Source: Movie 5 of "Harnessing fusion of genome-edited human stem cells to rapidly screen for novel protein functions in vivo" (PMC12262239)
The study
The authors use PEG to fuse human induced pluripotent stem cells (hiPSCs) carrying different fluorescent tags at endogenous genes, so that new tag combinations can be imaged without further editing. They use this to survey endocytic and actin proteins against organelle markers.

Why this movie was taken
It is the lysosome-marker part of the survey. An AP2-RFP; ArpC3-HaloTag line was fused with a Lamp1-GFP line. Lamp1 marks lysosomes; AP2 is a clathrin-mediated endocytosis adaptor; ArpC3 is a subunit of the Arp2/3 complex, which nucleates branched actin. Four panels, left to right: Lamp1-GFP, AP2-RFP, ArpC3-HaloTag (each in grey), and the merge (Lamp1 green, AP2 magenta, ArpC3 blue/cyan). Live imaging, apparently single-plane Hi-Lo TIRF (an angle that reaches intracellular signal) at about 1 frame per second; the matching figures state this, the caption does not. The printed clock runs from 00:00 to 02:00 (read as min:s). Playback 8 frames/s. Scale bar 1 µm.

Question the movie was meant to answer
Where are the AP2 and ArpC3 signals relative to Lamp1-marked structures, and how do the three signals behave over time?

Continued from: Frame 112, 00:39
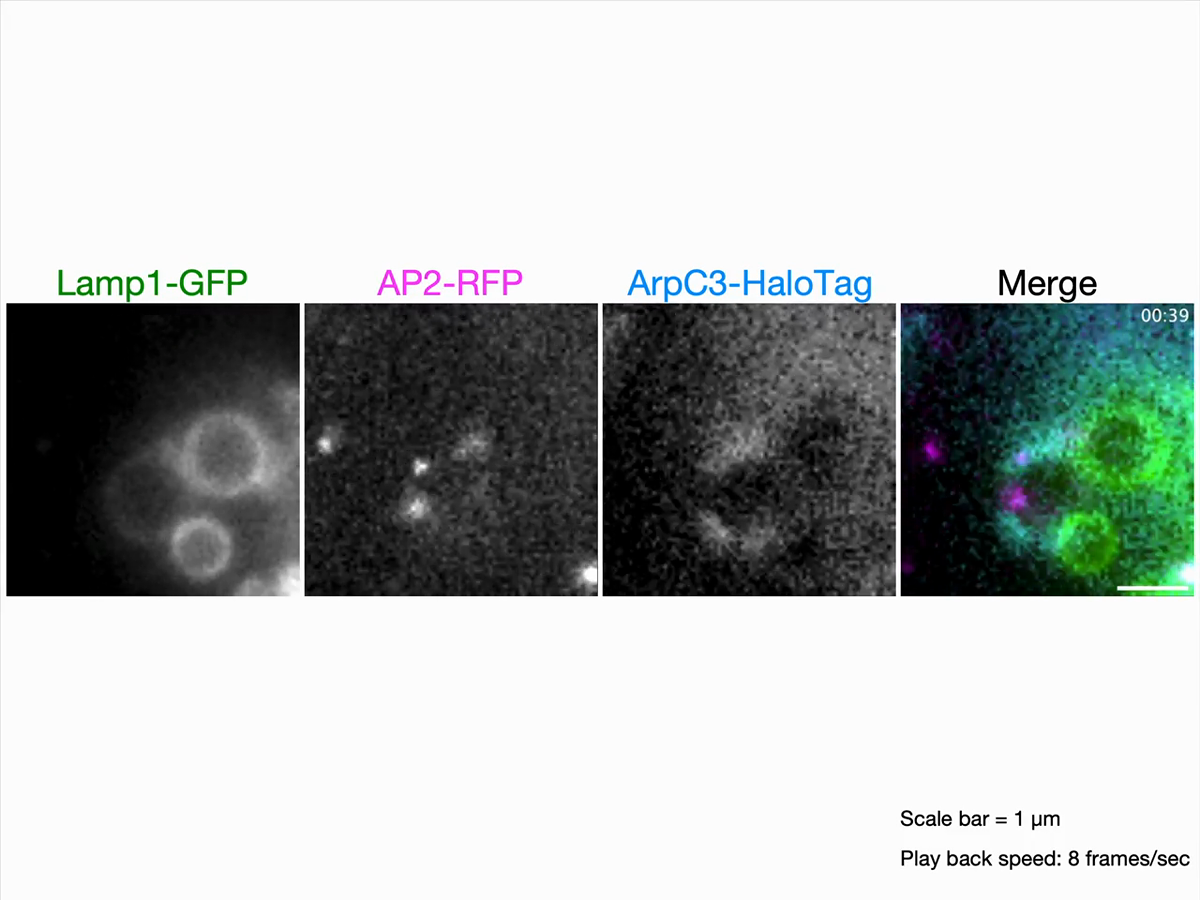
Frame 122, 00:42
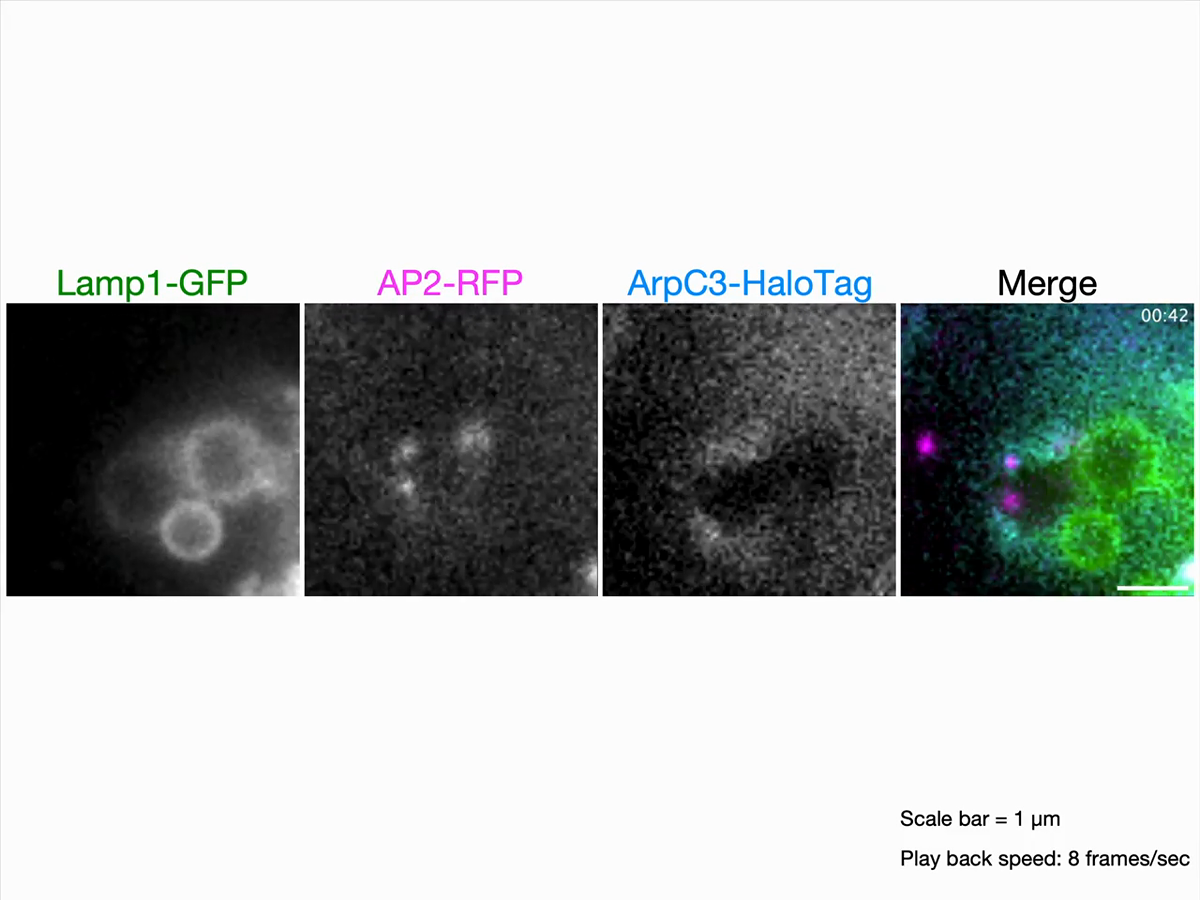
Branched actin on the rim facing the bright lysosome peaks briefly and then subsides, and the junction coat sharpens in the same second. At 00:40 the broad ArpC3 band condenses into compact foci, one about 0.25 µm from the second AP2 punctum and another about 0.2 µm from the junction AP2, which is compact just then. By 00:41-00:42 ArpC3 is dim and broad again and the junction AP2 is hazy, while both rim AP2 puncta remain. This weakens my preference at 00:39 for continuous, WASH-driven nucleation: coat-associated bursts could have blurred into one band, or the whole site came briefly into focus. No coat visibly leaves after the pulse.

The rim AP2 puncta and the faint compartment shift only about 0.1 µm. The gap between the small and bright lysosomes narrows by about 0.3 µm, mostly because the bright one moves.

The AP2 punctum away from the lysosomes is at its brightest at 00:41-00:42, still without an evident ArpC3 patch, so a coat here can persist without detectable branched actin.

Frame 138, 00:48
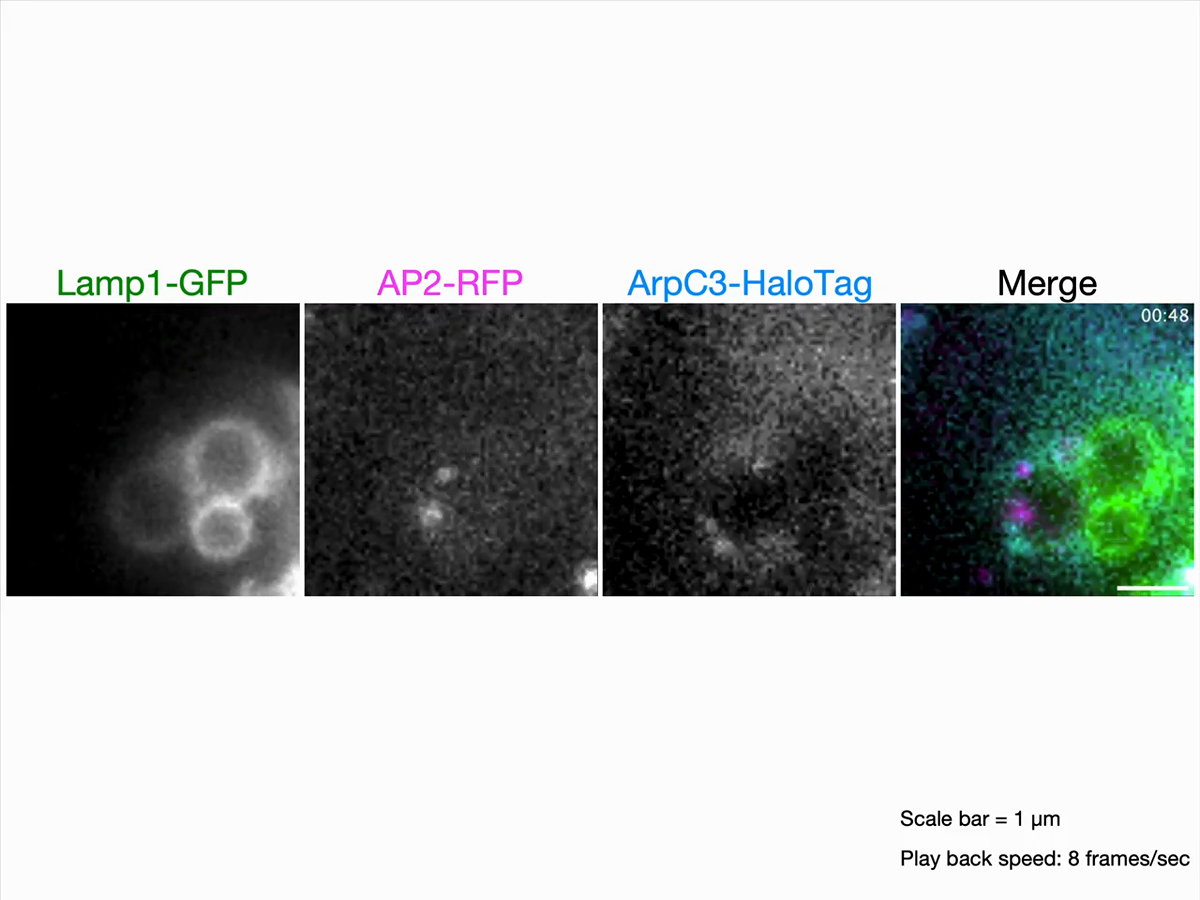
The junction coat sharpens briefly and then spreads again, while the two rim coats persist and travel with their compartment. ArpC3 foci brighten about 0.3 µm from the junction at 00:44, AP2 is most compact at 00:45, and it then spreads into a haze that is still present at 00:48 with most of its signal. That argues against a completed departure; a depth change is the simpler reading. The two rim puncta step about 0.2 µm one way around 00:43-00:44 and back by 00:46, together with the faint compartment and while the bright lysosome barely moves, strengthening the case that these coats are attached to the compartment or dragged with it.

The small lysosome slides about 0.4 µm between 00:44 and 00:46 and comes to rest against the bright one. Two ArpC3 patches mark the rim it passed, clearest at 00:46, so Arp2/3 there does not require that contact; their role is unknown.

The AP2 punctum away from the lysosomes blurs at 00:43 and is gone by 00:44, again without an ArpC3 patch. Uncoating, vesicle departure or a move out of focus are all possible.

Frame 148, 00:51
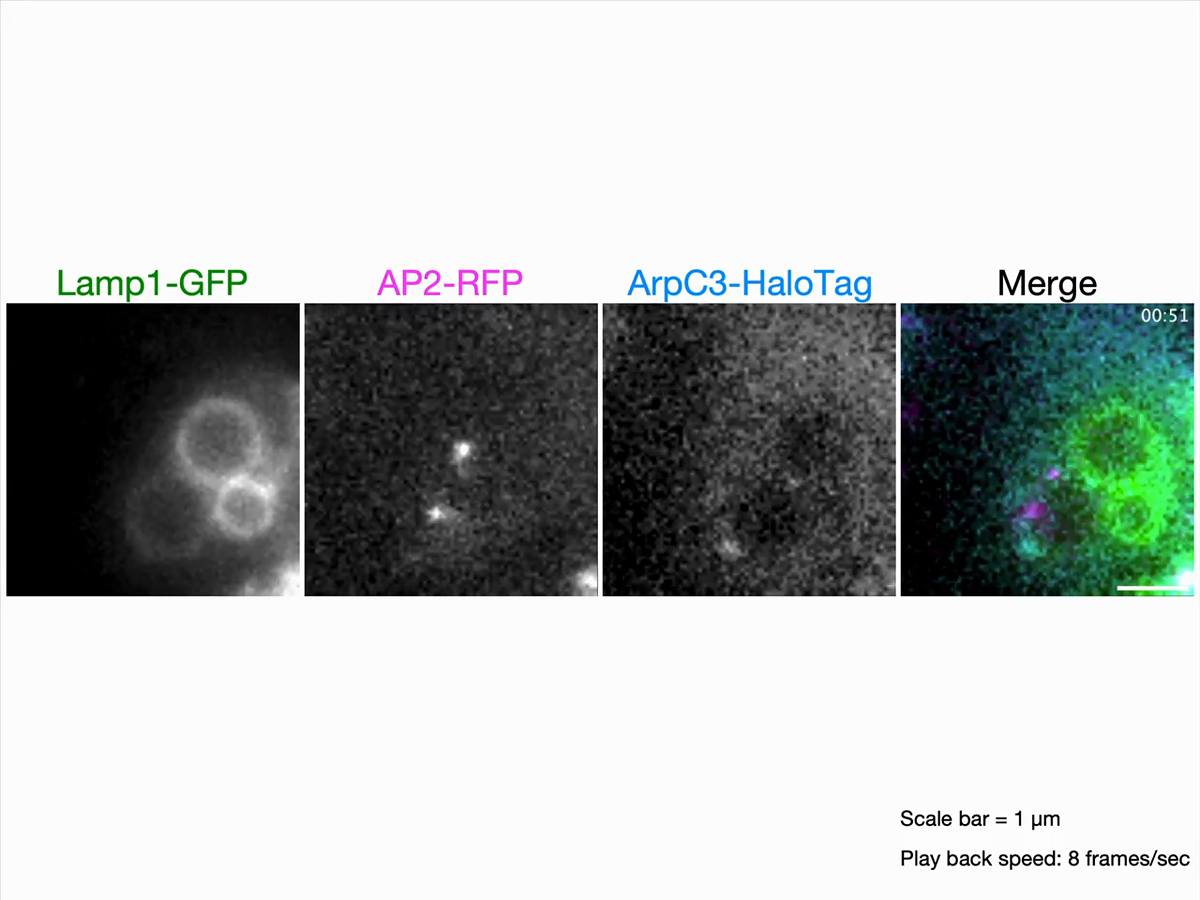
Branched actin comes down along the faint compartment's rim facing the bright lysosome while one of its AP2 coats slides along that rim. The broad ArpC3 band is visible until 00:49 and has merged into the cytosolic background by 00:50, as the patch nearest the small lysosome also fades. Only the compact ArpC3 patch on the outer side clearly remains, next to the lower rim AP2 punctum. Actin loss without loss of that coat again argues against a completed endocytic event there, although a focus shift could contribute.

The second rim AP2 punctum travels about 0.4 µm toward the junction between 00:49 and 00:51, staying visible but dimmer at first. The faint compartment moves about 0.3 µm in much the same direction, so most of this is shared movement, with some sliding along the rim. At the junction itself, the old AP2 haze falls close to background at 00:50-00:51.

The lower AP2 punctum shifts about 0.15-0.2 µm the same way and keeps its distance from the compartment's centre at 0.4-0.5 µm, so it still behaves as if attached. The small lysosome slides about 0.35 µm while still touching the bright one.

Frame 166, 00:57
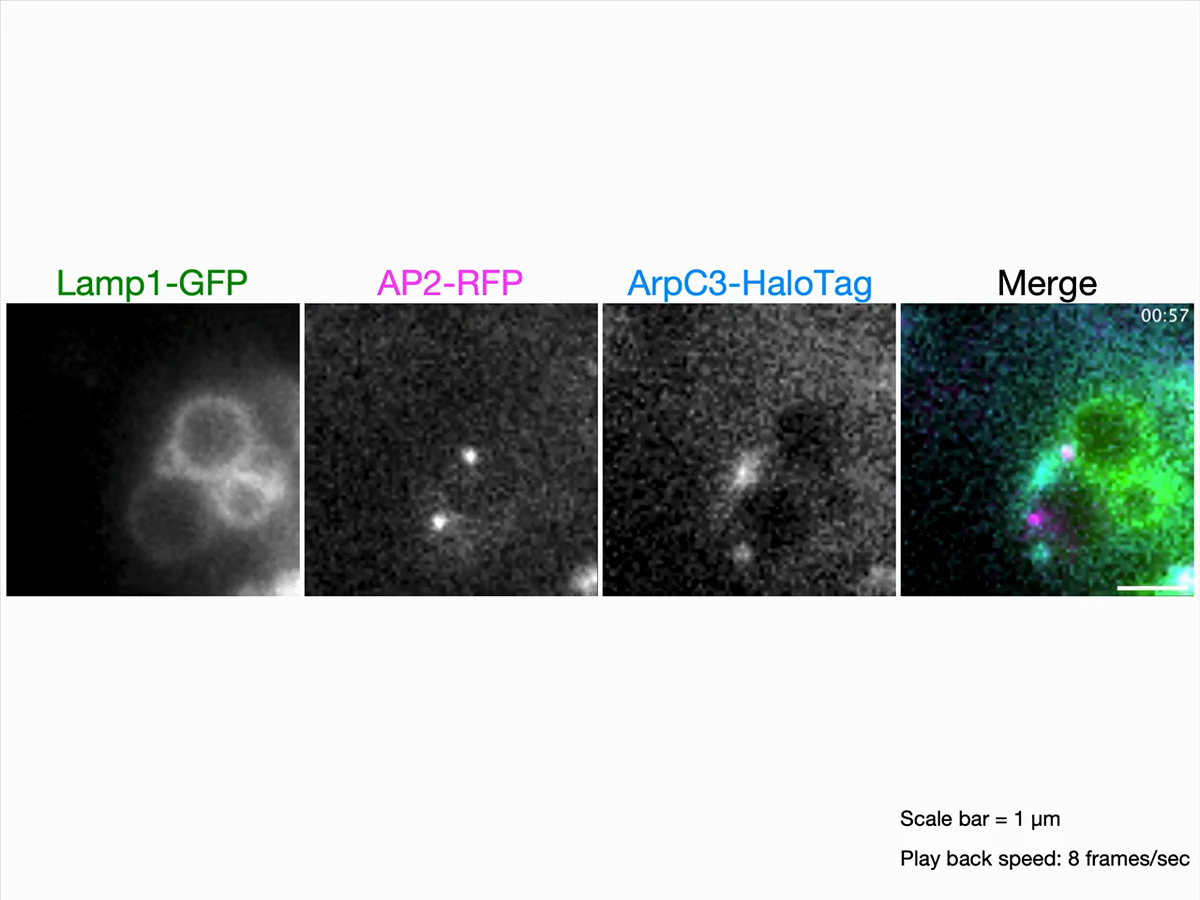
Branched actin rebuilds between two AP2 coats, on the faint compartment's rim facing the bright lysosome. The sliding rim AP2 punctum fades at 00:52, and at 00:53 a compact, bright AP2 punctum stands beside the bright lysosome at the junction. It lies where the junction coat was before and the bright lysosome sharpens in the same seconds, so that coat has more likely refocused or reassembled than been replaced by the sliding one. ArpC3 is barely above the cytosol until 00:52, rises as a diffuse band from 00:53, and is a strong elongated patch by 00:56-00:57. Its peak lies 0.3-0.5 µm from this upper AP2 punctum, so most nucleation is beside that coat rather than on it. The upper punctum stays compact and bright from 00:53 to 00:57, so this actin pulse has not yet ended in coat loss. Recurrence on one stretch of rim, spreading beyond the coat, again favours a local nucleator on membrane there, perhaps WASH, over a single endocytic burst.

The lower AP2 punctum also persists, with a compact ArpC3 patch 0.4-0.5 µm away.

At 00:57 Lamp1 membrane appears as a small projection at the junction, near the upper AP2 punctum. This could be a bud, tubule or neighbouring vesicle, but the lysosomes also look less sharp, so a focus shift may have revealed it.

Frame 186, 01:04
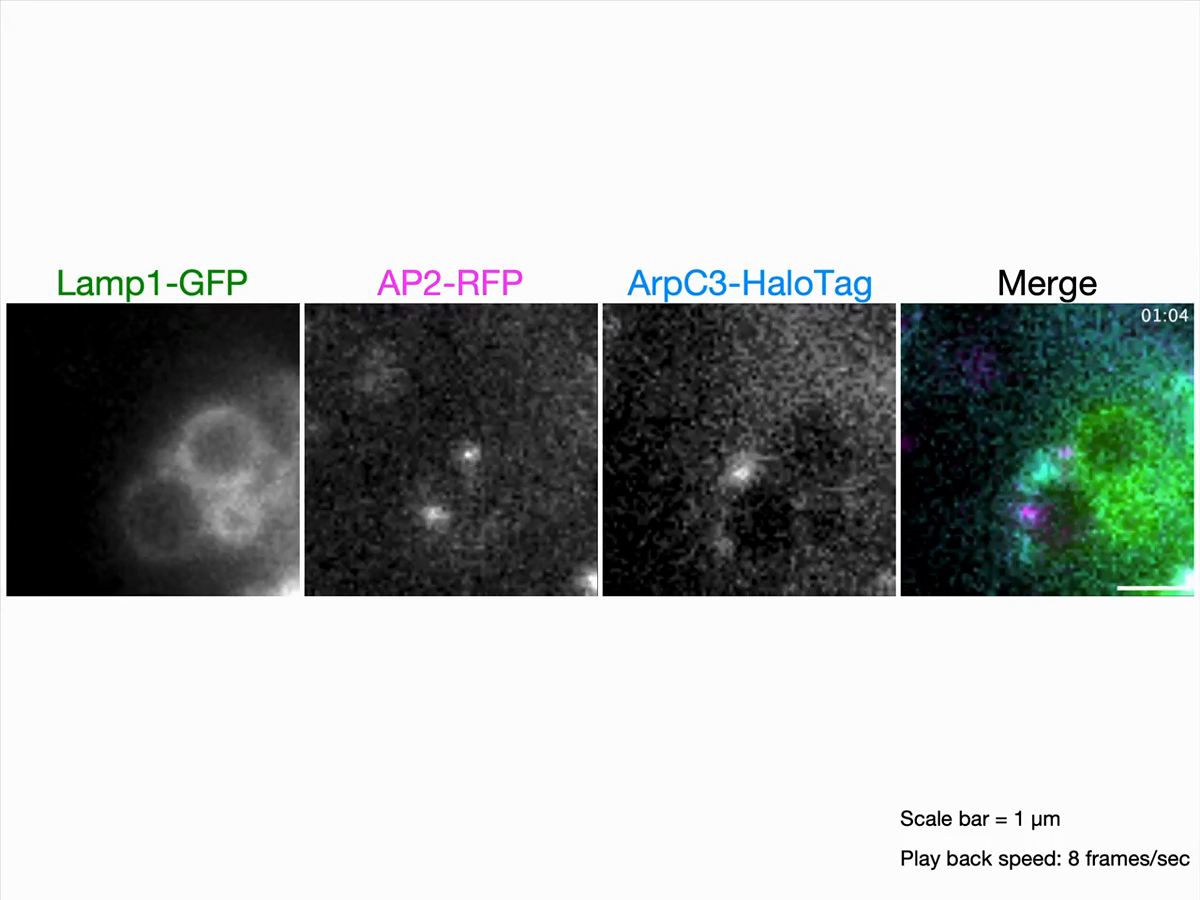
Branched actin is being maintained on the faint compartment's rim while both neighbouring AP2 coats fluctuate without leaving. The ArpC3 patch has now lasted roughly 10 s: it broadens briefly around 01:00-01:01, then tightens from an elongated band into a compact focus by 01:04. That focus is about 0.4 µm from the upper AP2 punctum and farther still, about 0.6 µm, from the lower one. This continued offset, well beyond the roughly 0.15 µm reported between ArpC3 and AP2 at hiPSC plasma-membrane pits [PMC9217951], strengthens the case for a separate nucleator beside the coats, although nearby plasma-membrane actin is not excluded. The upper AP2 punctum dims and recovers more than once, at 00:58 and 01:02, and the lower one weakens slightly, so depth changes are likely to contribute.

The ArpC3 patch on the compartment's outer side follows a different course, fading into a weak streak after about 01:02, so the two actin sites are controlled locally.

The small lysosome shifts only about 0.2 µm and stays against the bright one, without ArpC3 accumulating at their contact. Lamp1 signal persists at the junction, so the projection seen at 00:57 may be real membrane. A diffuse AP2 patch appears away from the lysosomes from about 01:01, perhaps an out-of-plane coat cluster.

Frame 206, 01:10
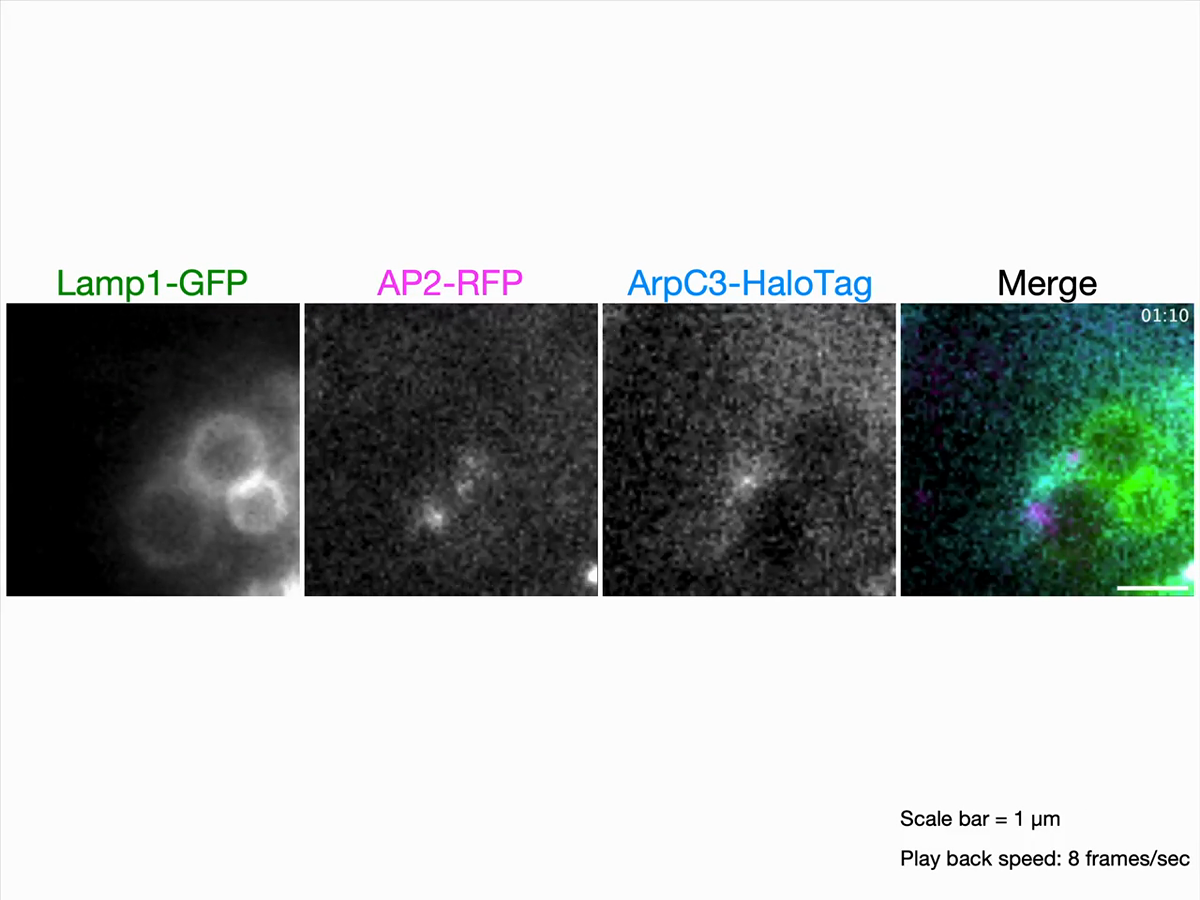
The coat near the bright lysosome and the branched actin beside it both stay assembled for most of this interval and weaken together at its end. The upper AP2 punctum is compact from 01:05 to 01:09, so the dips I noted by 01:04 were not lasting uncoating. ArpC3 stays concentrated 0.3-0.5 µm away until 01:09. At 01:10 both dim, but the total AP2 signal at the site hardly changes and the bright lysosome blurs from 01:09, so a depth change could account for much of it. Coat disassembly or vesicle departure after a prolonged actin pulse would also fit, but no vesicle is seen leaving. The lower AP2 punctum remains, somewhat weaker.

The small lysosome shifts about 0.3 µm, only part of it away from the faint compartment, and stays against the bright one. Its Lamp1 ring brightens too quickly for new Lamp1 delivery to be likely; movement into focus is more plausible. The Lamp1 projection at the junction is no longer distinct, and the diffuse AP2 patch away from the lysosomes fades.

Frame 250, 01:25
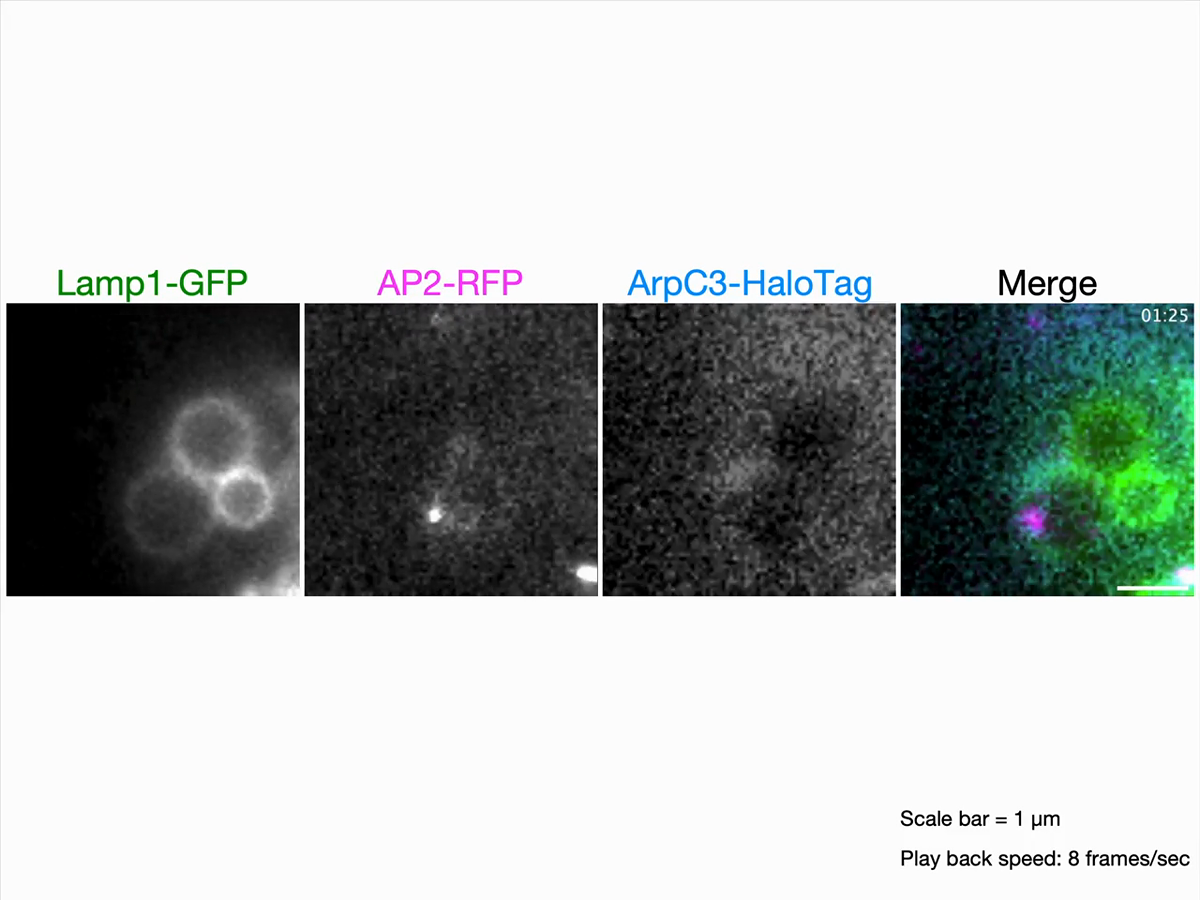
The coat near the bright lysosome fades while the lower AP2 coat persists, so the two sites have separate fates or lie at different depths. The upper AP2 turns hazy at 01:11, halves by 01:15 and is close to background at 01:18-01:24, as the adjacent ArpC3 focus spreads and fades into a dim band. The haze begins while the bright lysosome is blurred, but AP2 stays low after that ring regains some sharpness at about 01:18, so some real coat loss is plausible. Hazy AP2 returns at 01:25, which keeps defocus as an alternative.

The lower AP2 punctum, followed since about 00:30, broadens around 01:22-01:24 and is compact and intense at 01:25. Small, weak ArpC3 spots lie 0.2-0.3 µm from it around 01:12-01:15 and 01:18 without coat loss, while the broader ArpC3 patch at 01:25 sits about 0.6 µm away. It behaves like a long-lived coat or plaque rather than a single completing pit.

The small lysosome blurs through 01:14-01:20, then sharpens, probably moving in depth. The Lamp1 compartments and the lower AP2 coat all end within about 0.15 µm of where they began, and the coat keeps its place on the faint compartment, again as expected if it is attached.

